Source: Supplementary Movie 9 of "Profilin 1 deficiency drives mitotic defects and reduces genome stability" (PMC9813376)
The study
Profilin 1 is a small actin-binding protein that recharges actin monomers with ATP for new filament assembly. The authors reduce or remove it in cultured human and mouse cells and in mice, and examine cell division and the genome.

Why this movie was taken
It shows MC3T3 cells, a mouse mesenchymal line, engineered to be heterozygous knock-out for Pfn1 (Pfn1+/-). Supplementary Movie 8 is the wild-type counterpart. Cells were held in early S phase with 2 mM thymidine for 30 h, washed, and filmed from about 2 h after release. Single panel, phase contrast in greyscale, 20x objective; no fluorescent markers, so no structure is specifically labelled. Images were taken every 2 min for about 17 h and are played back at 10 per second. The yellow clock (top left) gives time since recording began and ends near 16 h 58 min. The red scale bar (bottom right) is 50 µm.

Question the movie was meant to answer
How do these cells behave in the hours after release, in shape and in division, and when?

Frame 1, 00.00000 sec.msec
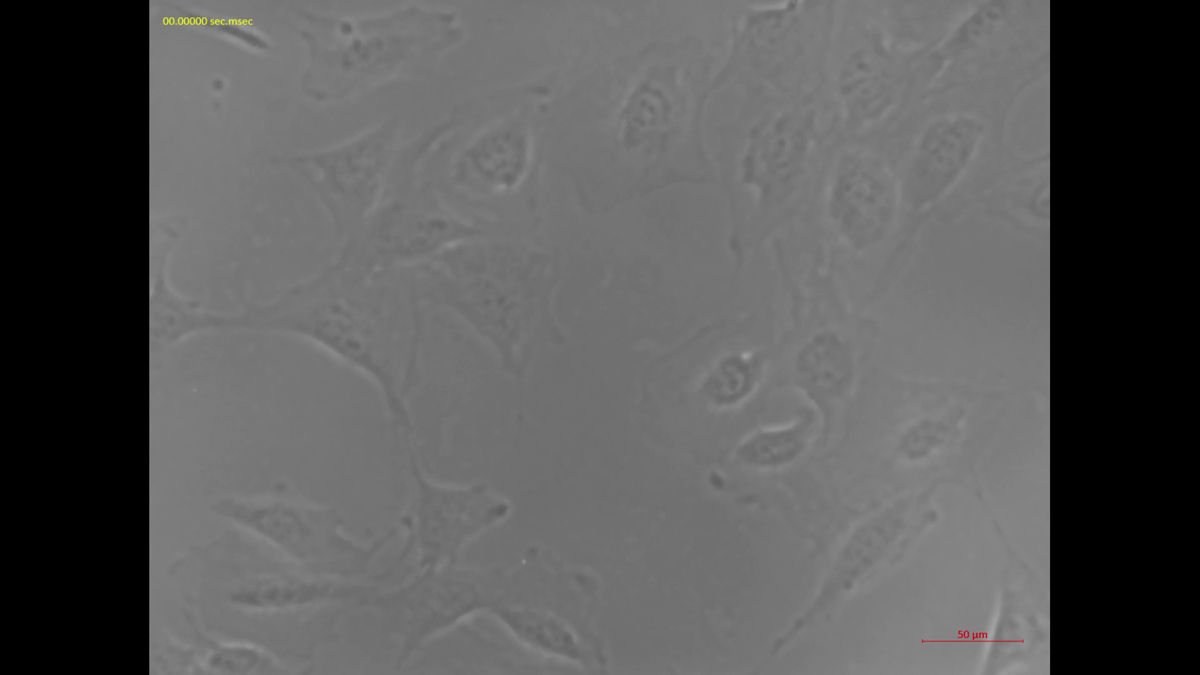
These Pfn1+/- mesenchymal cells are in interphase, probably replicating DNA, since thymidine was washed out only about 2 h ago. Excess thymidine depletes dCTP and stalls replication forks; washing restores balanced nucleotides, so the cohort should finish S phase, pass through G2 and reach mitosis within hours. The frame fits: every clearly resolved cell is flat and adherent, many have an oval nucleus with dark nucleoli, and none is rounded up with condensed chromosomes. Phase contrast cannot separate S from G2, however.

The cells form a loose, subconfluent layer. Some spread broad, thin lamellae, while others are spindle-shaped or span gaps with concave edges, which suggests actomyosin tension between adhesion sites. One cell draws out a thin process that reaches a neighbour below; this could be a migratory tail, an overlap or a leftover bridge from an earlier division, and a still image cannot decide.

Profilin 1 supplies ATP-actin to growing filaments, which support lamellae, the cortex that rounds a mitotic cell, and, with myosin II, the cleavage ring. One Pfn1 copy remains, so the test is whether reduced dosage alters spreading, rounding, furrowing or final separation, and when. Judging that needs the wild-type movie.

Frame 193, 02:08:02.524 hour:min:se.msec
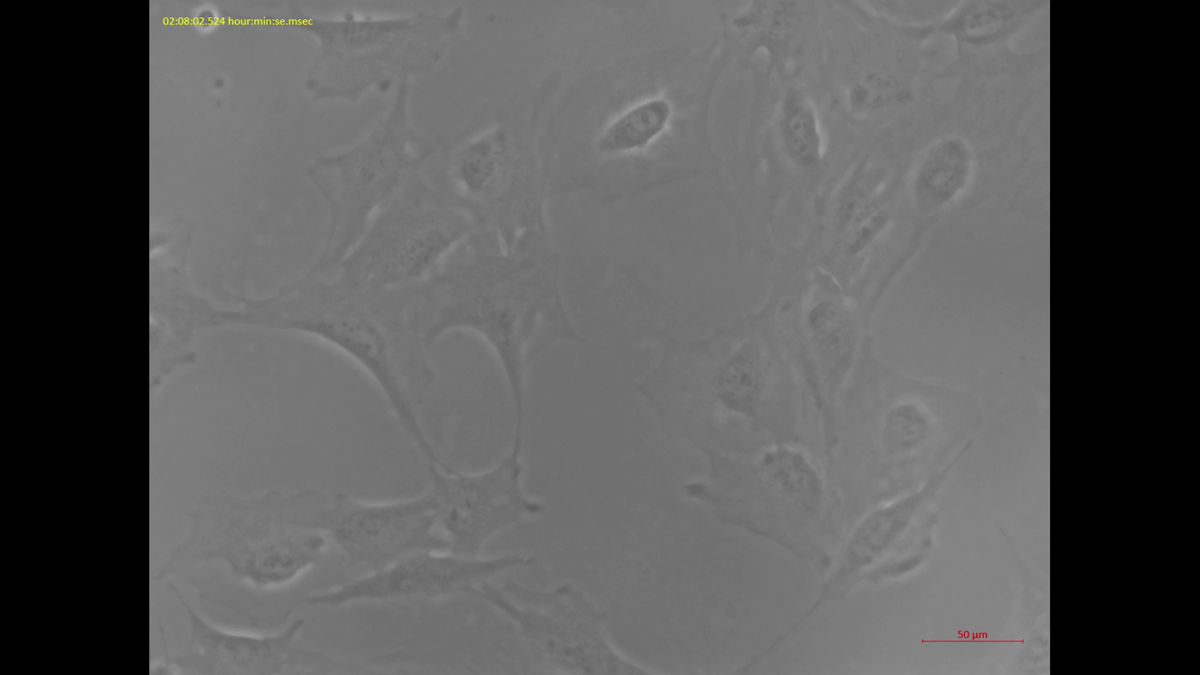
About 4 h after release, the cohort is still in interphase, probably finishing S phase or in G2. The cells crawl and reshape, but no clearly visible cell rounds up or furrows. A thin cell near the upper-left corner gives way to a small refractile sphere by about 1 h 26 min. It could be an early mitotic cell or a dying, detaching one; its small size and the overlying clock prevent a call.

One cell in the left-central group develops a concave free edge within 20 to 40 min, which deepens as its tail lengthens until it meets the cell below. This fits actomyosin contracting between adhesions. The older process to that same neighbour persists, and the new one arose without division, so it need not be a leftover bridge.

The upper-central cell thickens around its nucleus, brightening its halo, while its thin lamella stays spread, unlike true mitotic rounding. A central cell flattens instead, so thickness varies reversibly. One Pfn1 copy evidently supports motility and spreading.

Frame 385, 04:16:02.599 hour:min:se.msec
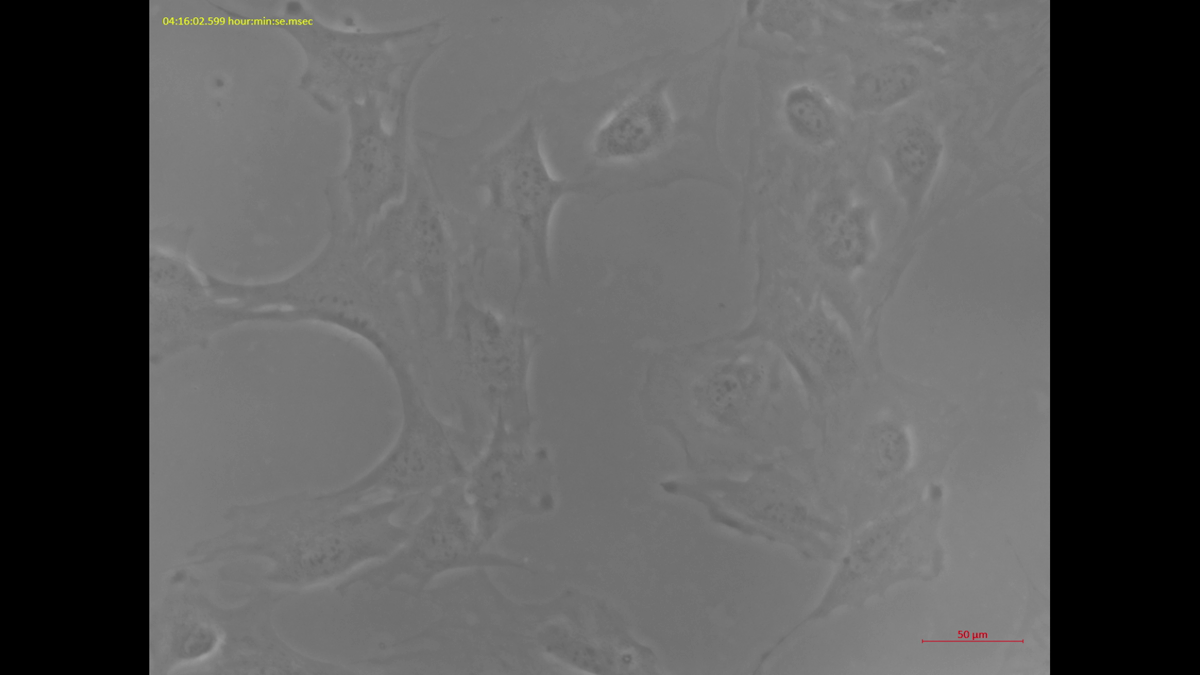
By roughly 6 h after release, the cohort still shows no clear division and is probably in late S or G2; nucleoli remain visible in many nuclei, as expected before mitosis.

Migration dominates. A cell from the lower-left group moves its nucleus steadily up into the corner where the older process is anchored, while that process broadens and the central cell's body follows its own process downward. That makes the central process more likely a leading extension than the "tail" I called it. Together these cells close the small gap between the two processes over about 2 h, leaving a smooth concave border on the larger gap, probably an actomyosin arc under tension. One Pfn1 copy therefore still supports protrusion and gap closure.

The upper-central cell flattens again, confirming reversible thickening. A neighbour to its right becomes compact with a bright halo, but its nucleus still looks interphase.

The refractile sphere appears to let go of the upper margin near 2 h 40 min and floats freely across the cells, leaving the field about 25 min later without dividing. A detached, probably dying cell now explains it better than mitosis.

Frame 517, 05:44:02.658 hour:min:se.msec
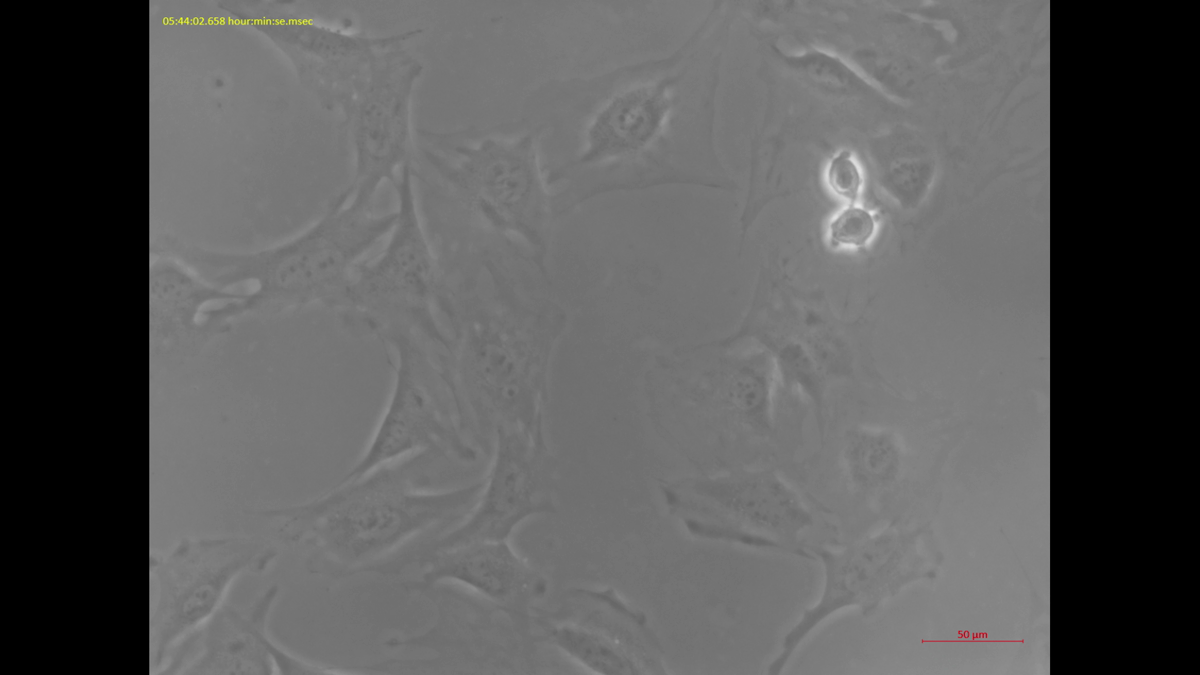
The first clear division begins about 7.5 h after release, so at least this cell has completed S phase and G2. At 5 h 14 min, the broad cell in the upper-right group is still flat; its nucleus has enlarged, and by 5 h 20 min it is grainy with its nucleoli fading, as expected in prophase.

The lamella then snaps back within 2 min, leaving a thick, bright-edged body at 5 h 22 min, but rounding is not completed. The contraction peaks near 5 h 26 min and then eases: the halo shrinks by about half by 5 h 38 min as the cell lengthens into an anchored wedge. A metaphase plate is visible in this angular cell from about 5 h 30 min, separates into two bands by 5 h 38 min, and a furrow divides the cell by 5 h 42 min. The cell thus appears to attempt rounding, relax and divide without ever becoming round as a whole. Weaker cortical tension or persistent adhesions could cause this, but one cell cannot tie it to Pfn1 dosage.

By 5 h 44 min two compact bodies share a narrow waist, as expected when a myosin II-driven actin ring closes midway. The lower daughter looks somewhat larger. Final separation is not yet shown.

The compact neighbour elongates and moves away without dividing, confirming its interphase state. Elsewhere, the left gap's smooth arc breaks into separate cell edges as cells shift.

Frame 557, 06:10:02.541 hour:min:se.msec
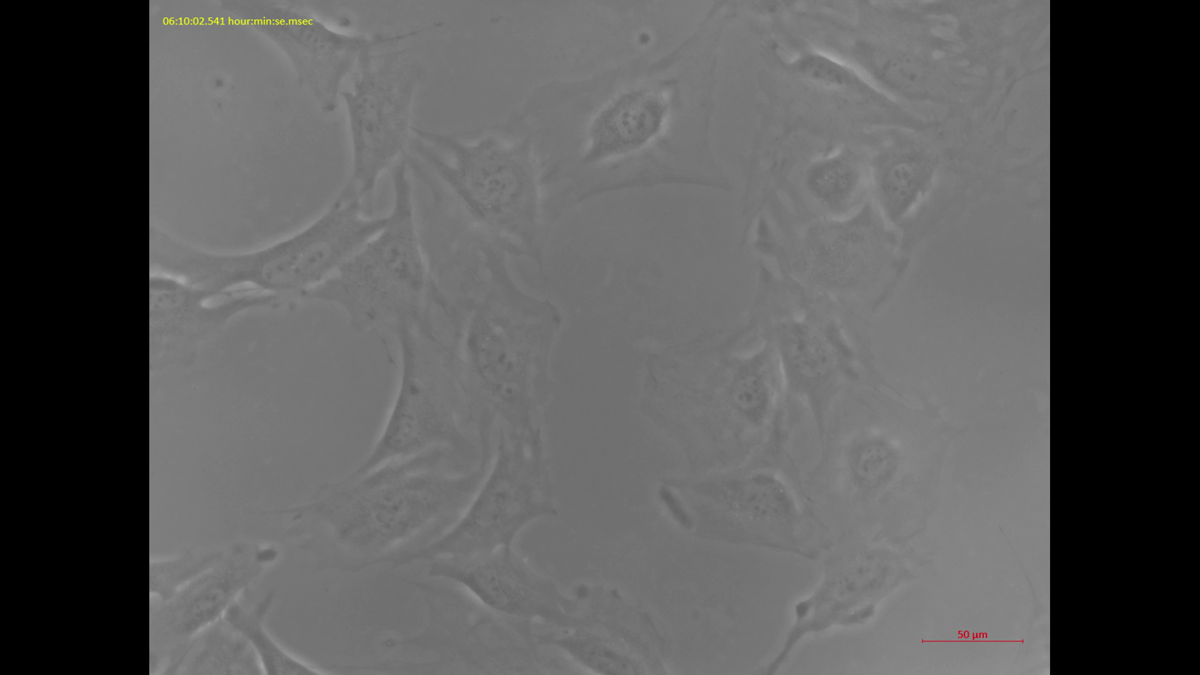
The first dividing cell exits mitosis and its daughters re-adhere. Within 4 min both daughters lose their round outline and push out short processes, and by 5 h 52 min the lower one is star-shaped. In other cells, falling Cdk1 activity relaxes the mitotic cortex and restores integrin adhesion and Arp2/3-driven protrusion; the same probably happens here.

The sisters spread unequally. The lower daughter is a broad, thin sheet by 5 h 58 min, while the upper stays thick and angular until about 6 h 2 min, then flattens by 6 h 6 min, with an interphase-like nucleus reappearing. The lower daughter faces open substrate, whereas its sister is wedged beside a neighbour, so crowding is one plausible reason.

One Pfn1 copy therefore supports fast respreading here. The sisters still abut, and a thin midbody bridge would be hard to see beneath the overlap, so abscission remains unproven. No other cell clearly enters mitosis, so division is not yet a synchronous wave.

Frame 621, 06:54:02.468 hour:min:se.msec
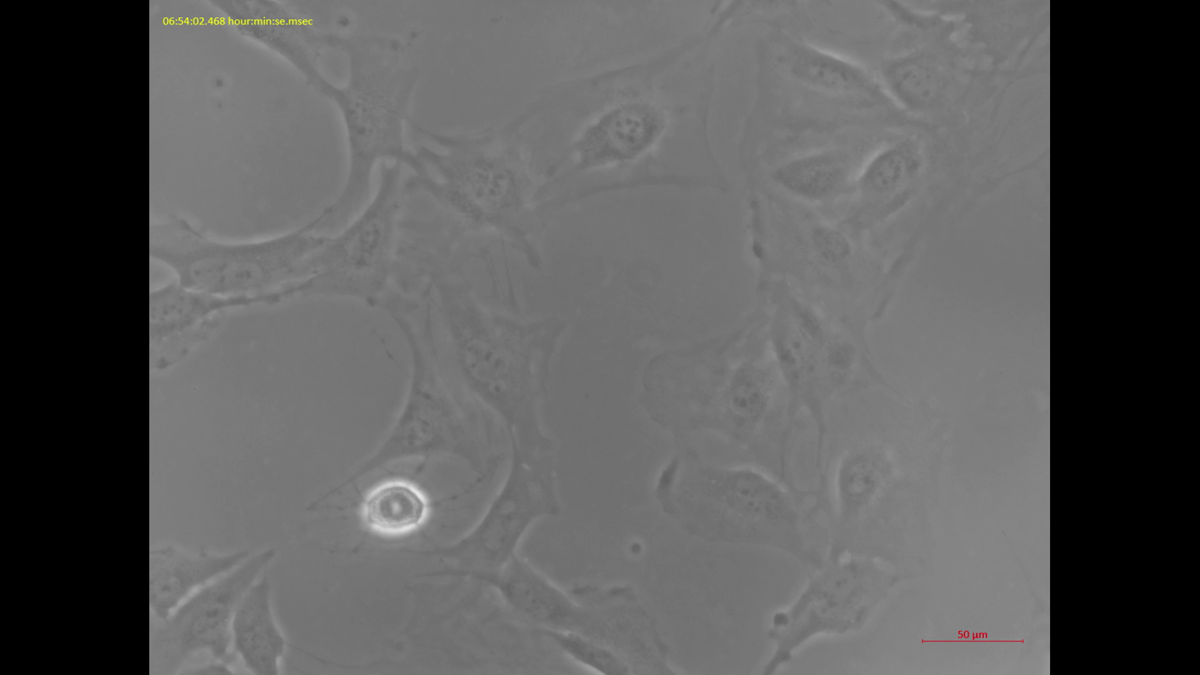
A second cell enters mitosis, nearly 9 h after release, and reaches anaphase by 6 h 54 min, more than an hour behind the first. This broad cell in the lower-left group is still flat at 6 h 24 min. By 6 h 32 min its nucleus looks compact and contrasty, probably from chromosome condensation, and by 6 h 34 min its margin pulls inward, wrinkling the cell body. After a slight easing at 6 h 36 min, the body draws in steadily and becomes star-shaped by 6 h 42 min, held at a few anchors.

A dense bar, almost certainly the metaphase plate, crosses the cell from 6 h 44 min, while it is still angular. Rounding is complete only at 6 h 54 min, when two dark bands flank a bright midzone, as expected in early anaphase. Thin retraction fibres still mark the former footprint.

In other cells, Cdk1 activity loosens adhesions while RhoA-driven actomyosin and osmotic pressure round the cell; the same machinery probably acts here. One Pfn1 copy thus permits full rounding in roughly 20 min, but here it trails chromosome alignment by about 10 min.

The earlier daughters stay spread, and their final separation remains unresolved.

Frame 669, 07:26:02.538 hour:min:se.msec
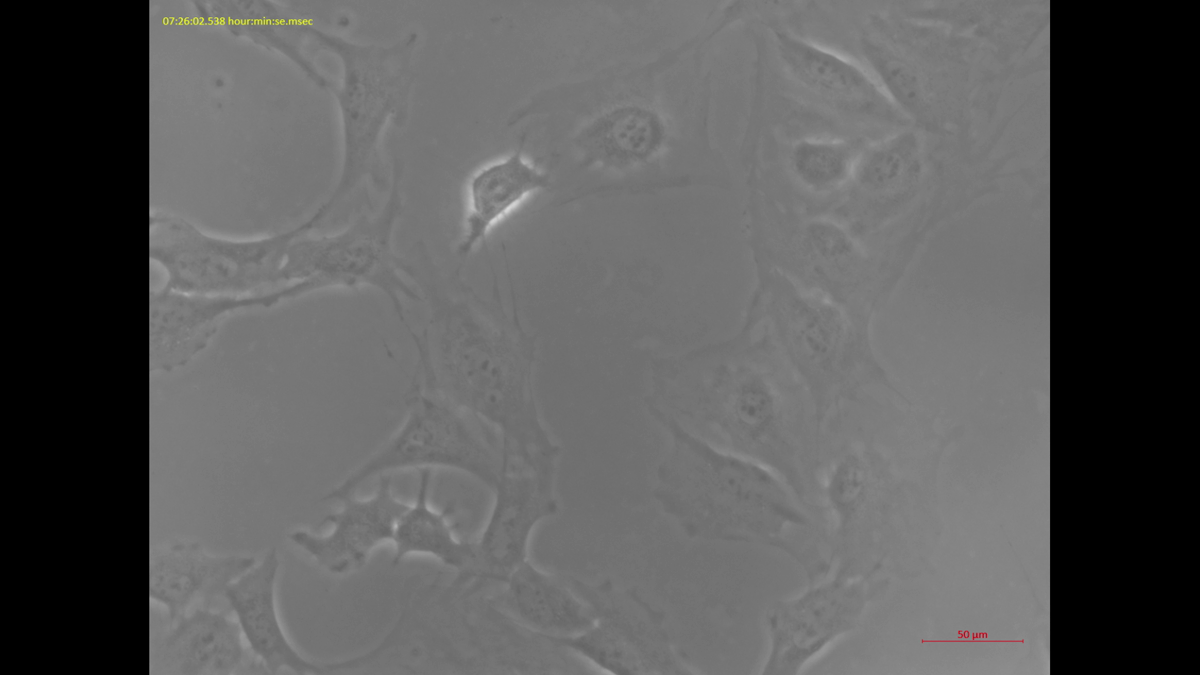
The second cell completes its division, and a third appears to be entering mitosis. A furrow indents the second cell by 6 h 56 min and splits it into two similar bodies by 6 h 58 min, so one Pfn1 copy again supports rapid actomyosin ring closure.

By 7 h 4 min the daughters send out short processes, some in line with the earlier retraction fibres, which in other cells guide respreading (PMC7614879). By 7 h 10 min they are star-shaped, with concave edges between anchors suggesting cortical tension. The left sister then flattens faster; the right stays compact, with one process reaching the cell above. Their narrow contact persists, so abscission is unresolved.

The third cell, just left of the upper-central cell, is spread at 7 h 14 min, retracting at 7 h 20 min and compact, bright-edged and angular by 7 h 26 min, having withdrawn from its left neighbours. Dense material forms a ring around a pale centre by 7 h 24 min, which resembles a prometaphase chromosome ring, so mitotic rounding is very likely.

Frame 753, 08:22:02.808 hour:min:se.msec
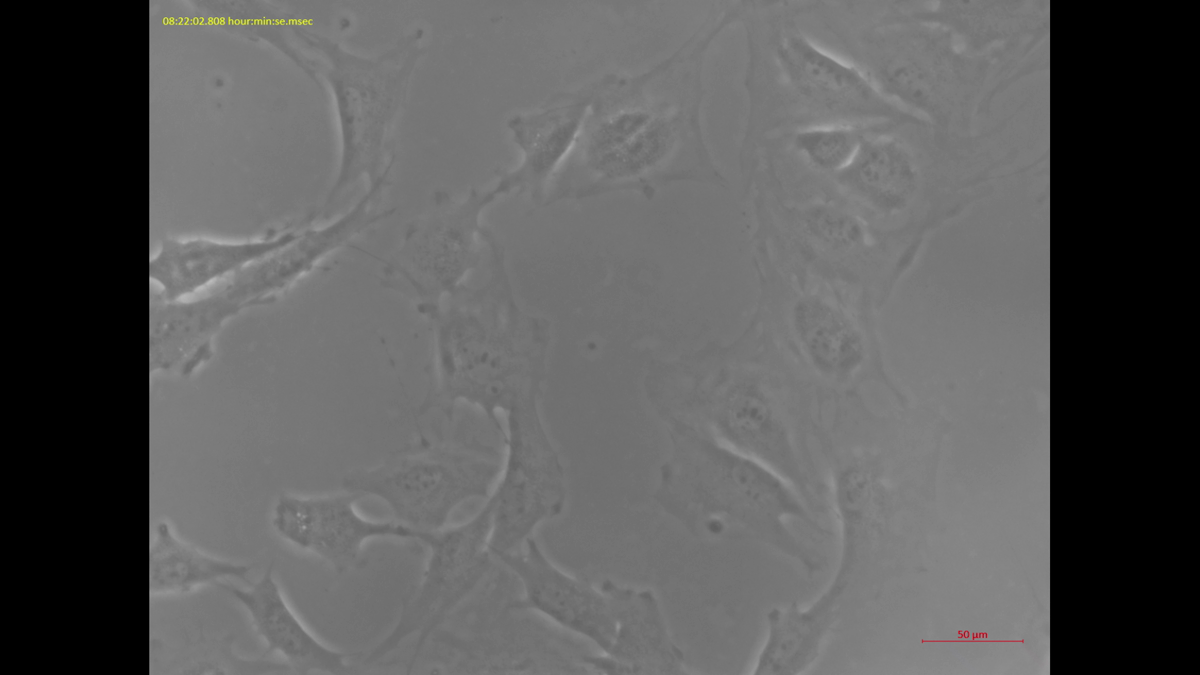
The third cell divides, confirming that its contraction was mitotic rounding. At 7 h 34 min a dense bar lies across its long axis, almost certainly the metaphase plate, although the cell is still angular and held at both ends. By 7 h 44 min it has split along that axis into two compact bodies, so anaphase and furrowing together took no more than 10 min. Spindles in other cells often align with adhesions and retraction fibres, which probably explains this axis.

The daughters are throwing out processes by 7 h 54 min, then pull apart as they respread. The lower one is a thin sheet by 8 h 12 min, with a nucleus visible again. A strand still links the sisters at 8 h 22 min, probably a stretched intercellular bridge or overlapping tails; the second cell's daughters also seem joined by a drawn-out process. One Pfn1 copy supports furrowing, but abscission is unproven in both pairs.

The upper-central nucleus now looks larger and grainier, possibly late G2, although flattening could do this.

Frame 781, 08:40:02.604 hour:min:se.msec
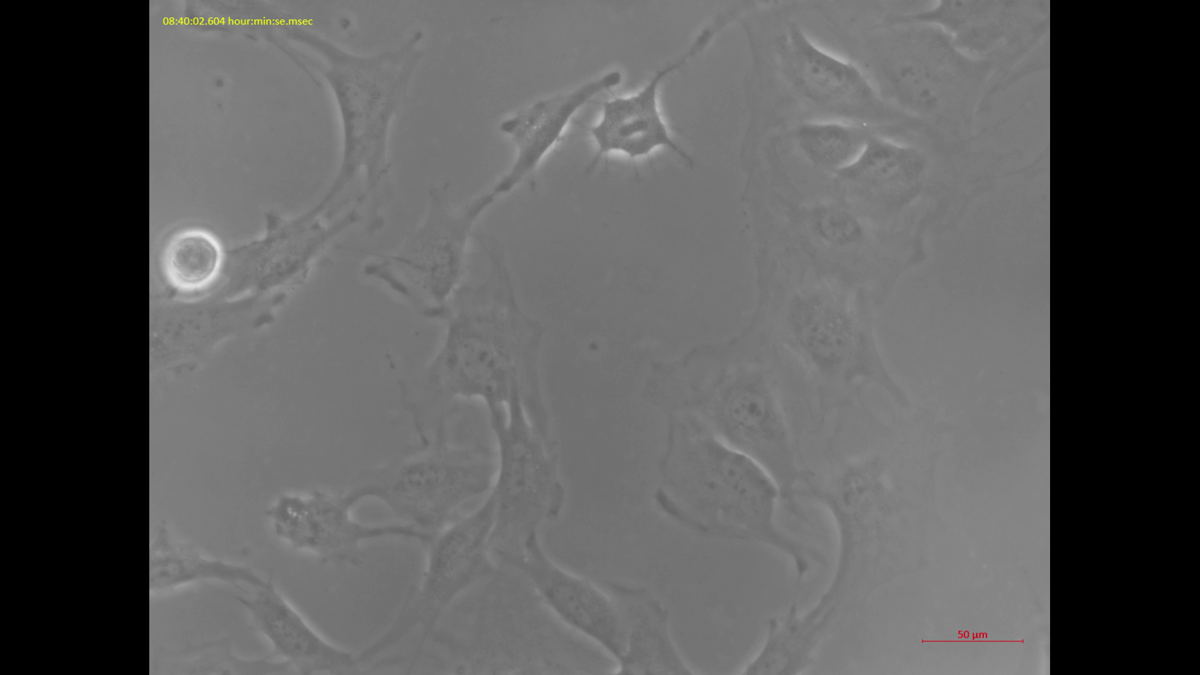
Two more cells enter mitosis almost together, about 10.5 h after release, so entries are becoming more frequent. The upper-central cell supports my late-G2 suspicion. Its lamella withdraws from about 8 h 28 min into a compact, bright-edged body at 8 h 30 min; the contraction seems to ease slightly by 8 h 34 min before drawing in again. By 8 h 36 min a dense bar, almost certainly the metaphase plate, lies across the cell, and it stays there while the body is star-shaped at 8 h 40 min, held by retraction fibres and anchored corners. Chromosome alignment therefore again precedes rounding.

The spindle-shaped cell at the left edge thickens into a teardrop by 8 h 30 min and becomes a bright-haloed sphere by 8 h 38 to 8 h 40 min. Two dark spots, probably nucleoli, persist until about 8 h 36 min and then fade, suggesting that rounding began in prophase, before nucleolar disassembly. This cell has not yet shown that it divides.

One Pfn1 copy thus permits opposite orders, round before the nucleoli vanish or still angular at metaphase. The left-edge cell started narrow and the upper-central cell broadly spread, so spread area or adhesion strength may explain the difference.

The third cell's upper daughter elongates alongside the retracting cell, but a strand still appears to link it to its sister, so abscission remains unproven.

